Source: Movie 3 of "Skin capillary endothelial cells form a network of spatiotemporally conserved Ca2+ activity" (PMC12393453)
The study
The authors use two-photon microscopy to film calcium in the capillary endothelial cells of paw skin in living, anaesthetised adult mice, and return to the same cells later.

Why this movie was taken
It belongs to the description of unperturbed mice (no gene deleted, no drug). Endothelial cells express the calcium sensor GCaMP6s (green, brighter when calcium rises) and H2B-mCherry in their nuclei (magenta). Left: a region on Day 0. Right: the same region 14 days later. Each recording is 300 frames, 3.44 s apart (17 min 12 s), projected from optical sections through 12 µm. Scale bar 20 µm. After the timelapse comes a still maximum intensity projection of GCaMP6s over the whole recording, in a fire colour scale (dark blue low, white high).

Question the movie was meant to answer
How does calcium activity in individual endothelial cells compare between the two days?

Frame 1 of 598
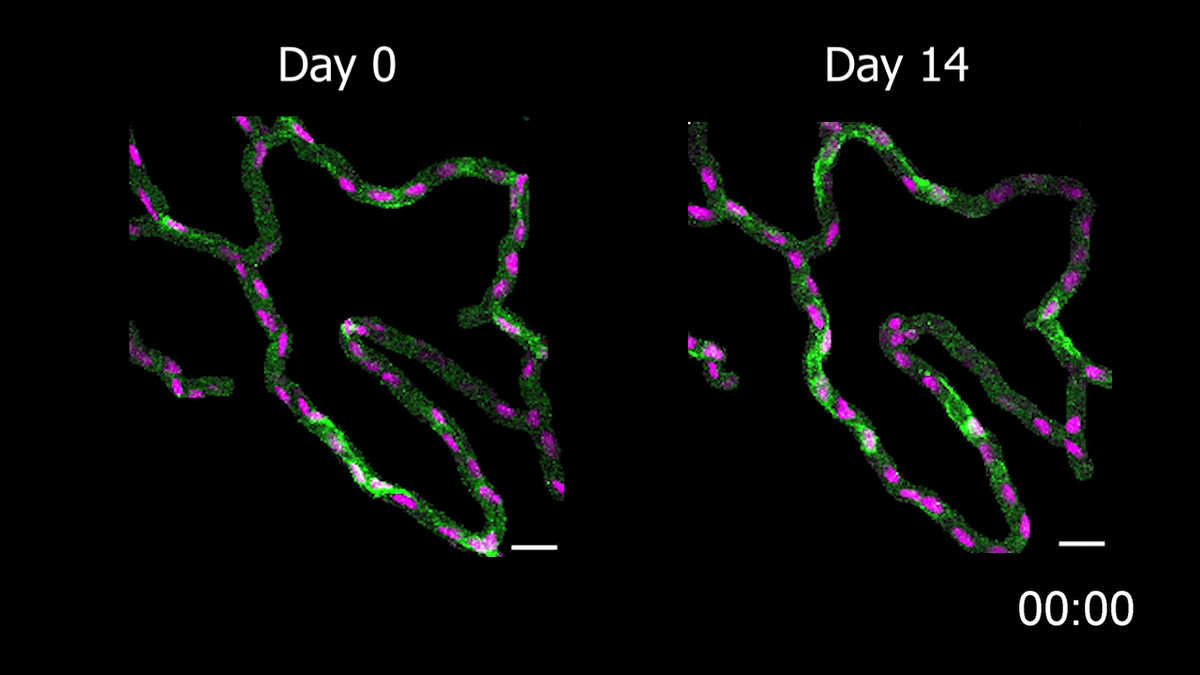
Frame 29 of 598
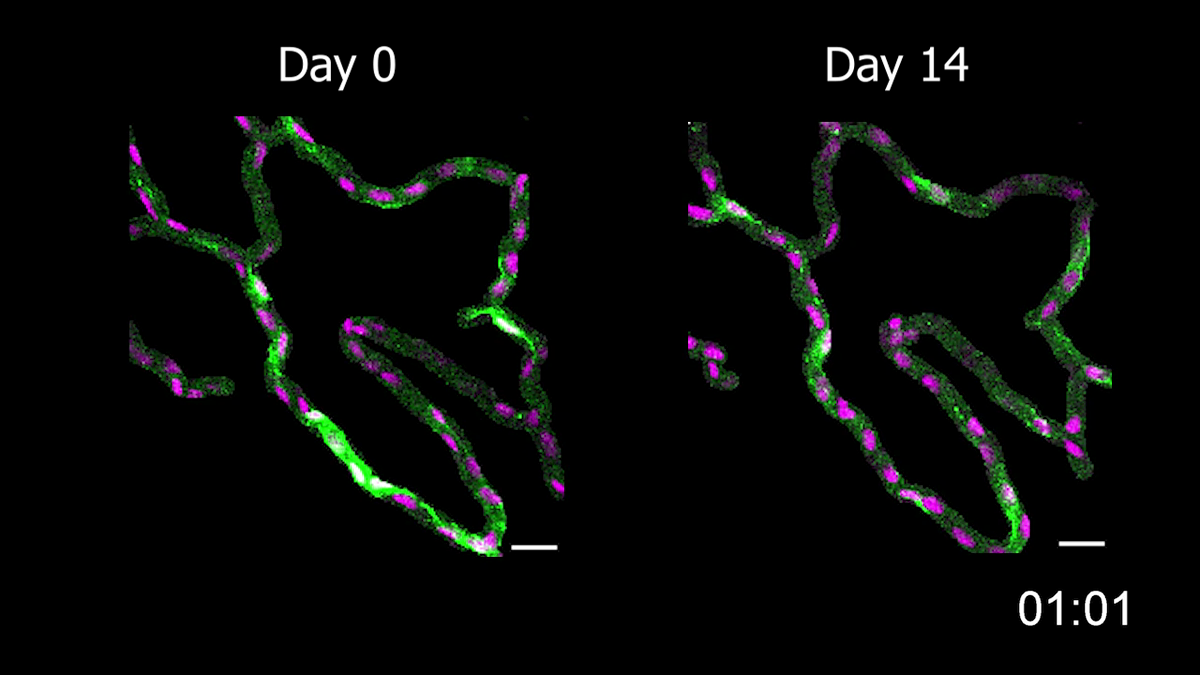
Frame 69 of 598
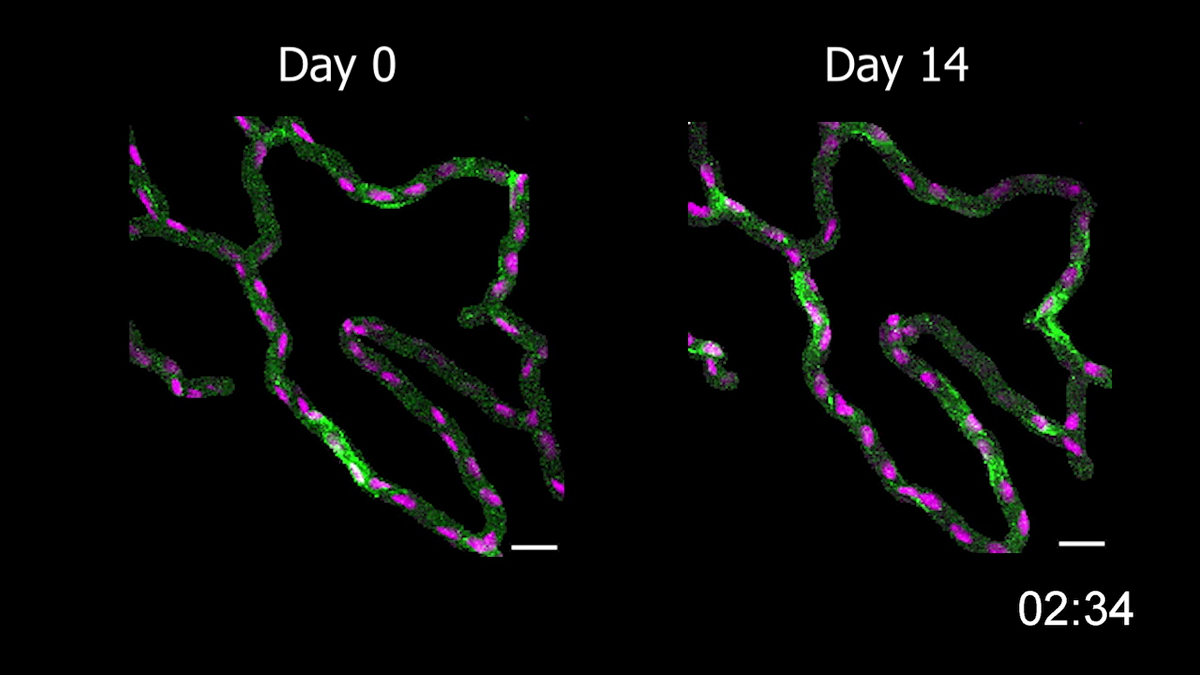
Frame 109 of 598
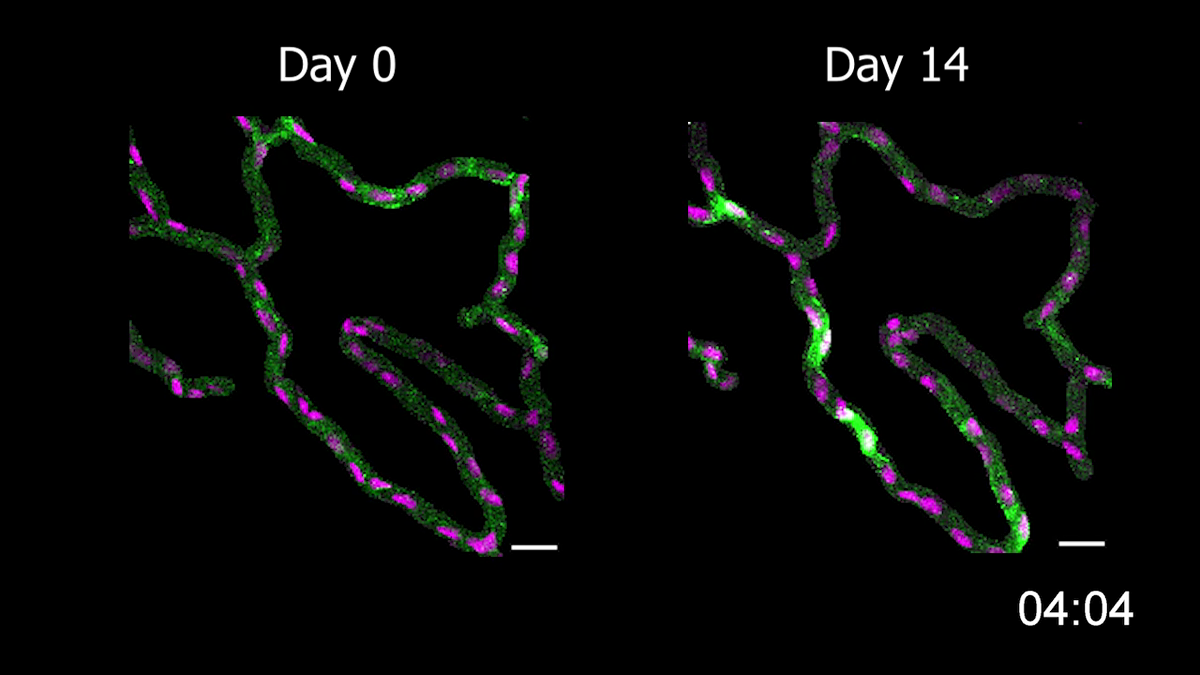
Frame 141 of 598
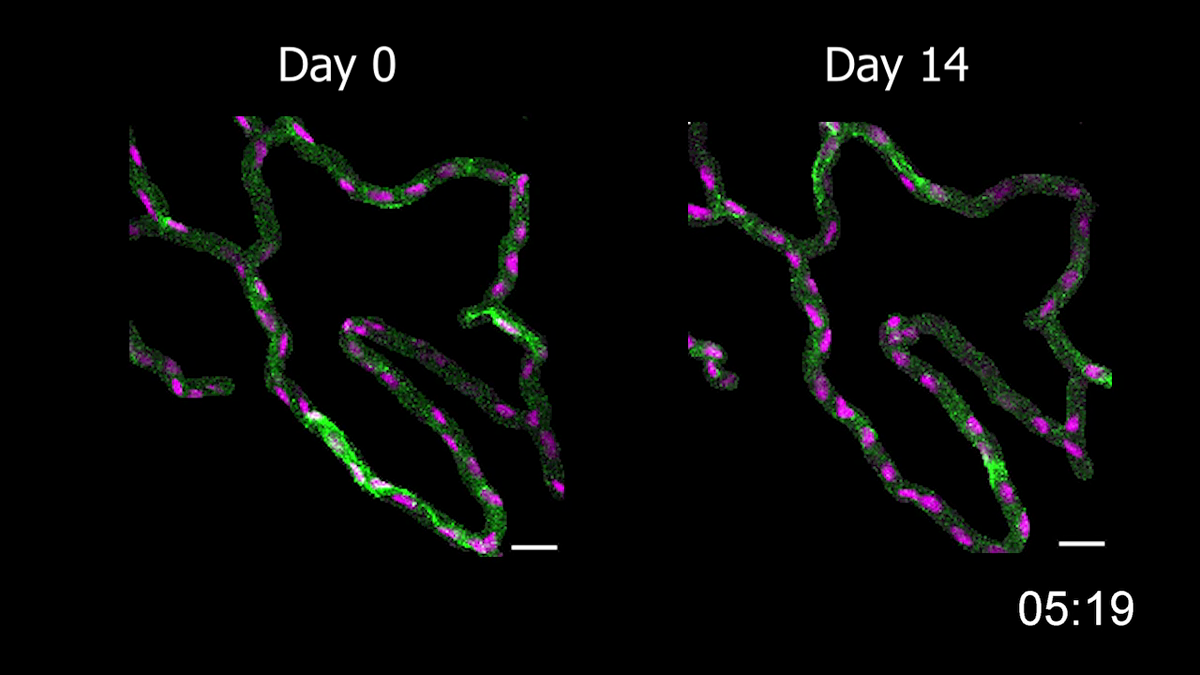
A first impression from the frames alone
The permissive map persists for two weeks but the dominant signalling group moves along the same tube. The frames show largely the same places signalling on both days (outer limb, bend, kink, tip). Dominance changes: the outer-limb stretch near the bend has the highest peaks on Day 0, and the high outer-limb group has them on Day 14. Each leader is still active, but weaker, on the other day. The notes' measurements agree: time raised goes from about 39% to 10% in one group and from 20% to 44% in the other. Inference: two layers of control, a lasting competence of each cell and a separate changeable local drive or coupling that picks the current leader. This differs from both a fixed trait and random activity. One region filmed twice cannot exclude hour-to-hour switching.

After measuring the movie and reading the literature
Same capillary cells signal; the busiest ones change
In one patch of mouse skin filmed two weeks apart, mostly the same capillary cells show calcium activity both times, but a different group of neighbours has the longest and brightest signals, which is what the source paper already reports cell by cell.

The missing tests come first. There is one 14-day control region, no unperturbed revisit between 1 and 23 hours, and no manipulation of cause. The two-layer mechanism proposed by the first reader is therefore untested.

What is seen is solid. After removing duplicate frames and matching nuclei, 4 of 4 cells near the bend fall in time raised and 4 of 4 cells below the junction rise, on average from 45 to 13% and from 18 to 43%. The swap survives four thresholds and removal of each day's two-minute giant event, and holds in all fifths of both recordings. It is mainly a swap of event duration. Baseline, saturation and cells sliding along the vessel do not explain it. Two qualifications: the bend group was already declining during Day 0, and the inner limb also reached top peaks.

Across 43 cells, ranks repeat within a recording (rho 0.79) but poorly over 14 days (0.32; -0.08 among cells active both days), although peak size is partly kept (0.49). Of cells unusually active in one half-recording, 10 of 15 remain so in the other half, but 4 of 30 across days. Any-activity status is kept in 37, 36 and 33 of 43 cells at low cut-offs, above chance, but in 26 of 43 at a 10% cut-off, not above chance. So 'the permissive map persists' holds for weak activity only, and a single graded quantity with a threshold would fit as well as two layers.

Other control revisits keep ranks better: 0.71 and 0.73 at 30-60 minutes, 0.60 at 24 hours. But intervals overlap, two of the three involve a topical treatment, 20 of 47 DMSO cells changed substantially within the hour, and neighbours also changed together in the nifedipine revisit. A day-scale process is thus favoured, not established.

The paper already makes the point. At 14 days 67.8% of cells keep status, but 5.58% of high-frequency and 0% of high-duration cells do; at 24 hours 71.1, 28.9 and 17.0%. Figure 1J shows this very region with the bright stretch moved, and 1K marks most of both groups active on both days. Figure 2G shows that control high-duration cells on the two days are different cells, and Figure 5 draws the model. What remains is neighbour-shared change and a within-recording comparison in one region. The finding is real, already in the source paper, and of low added interest.

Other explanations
1. One noisy graded activity with a detection threshold, no second layer (cannot be separated; 45%). For: status is kept only at low cut-offs. Against: within-day ranks are far more stable than between-day.
2. Chance bursts of minutes make false leaders (15%). For: one giant event per leader, decline through Day 0. Against: survives excision; halves agree at 0.72-0.86.
3. Switching within an hour (20%). For: the brightest cell often changes in short revisits (before-treatment leader by time raised ranks 18th in DMSO, 4th in nifedipine; by peak 18th and 38th) and 20/47 DMSO cells change by >0.15. At 24 h, too, the peak leaders change rank (14th, 33rd), though the time-raised leader stays first. Against: overall ranks stay at about 0.7. These revisits include a topical treatment.
4. Session effects: mounting, coverslip pressure, isoflurane, focus (25% as contributor). For: contact and anaesthesia at every session. Against: the 24 h revisit keeps ranks better, but it is another region.
5. Cells slid along the tube (<5%). Against: nuclear order matches; paper's Fig S2D. Shifting hairpin ranks by 4-6 cells raises rho to 0.37-0.40 from 0.22, which would fit sliding, but the nuclear pattern and junctions do not shift.
6. Sensor level, saturation, display scaling (<5%). Against: similar baselines, about 1% of pixels saturated.

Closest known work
PMC12393453 (opened; source) and PMC13320711 (opened; PNAS version): same region, same finding per cell; what is left is the neighbour-shared change and the within-recording comparison. PMC4836367 (opened): clusters of detector cells in artery endothelium and wave patterns repeatable over successive acetylcholine doses; evoked, ex vivo, no days-long follow-up. PMC11996457 (not opened, abstract): beta-cell leaders and hubs stable at least 7 days in vivo, a contrasting tissue. PMC11820133 (not opened, abstract): islet synchrony centre regionally but not cellularly stable between oscillations.

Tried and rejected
Duplicate frames were removed. Threshold, giant events, baselines, saturation and sliding do not explain the swap. 'Blockwise change is a day-scale feature' was rejected: it also appears in a 30-60 min revisit. 'Status is lasting whatever the cut-off' was rejected: lost at 10% here; at 1% it is not above chance in the DMSO and nifedipine panels (42/47, 56/62). Cx43cKO panels (14-day rho 0.17; DMSO 0.45) were set aside: 7-17% of pixels saturated and persistent activity breaks the baseline; their low 14-day rho conflicts with the paper's own retained persistence. The searches run for lasting or switching endothelial activity found only the source paper and its PNAS version on this point.

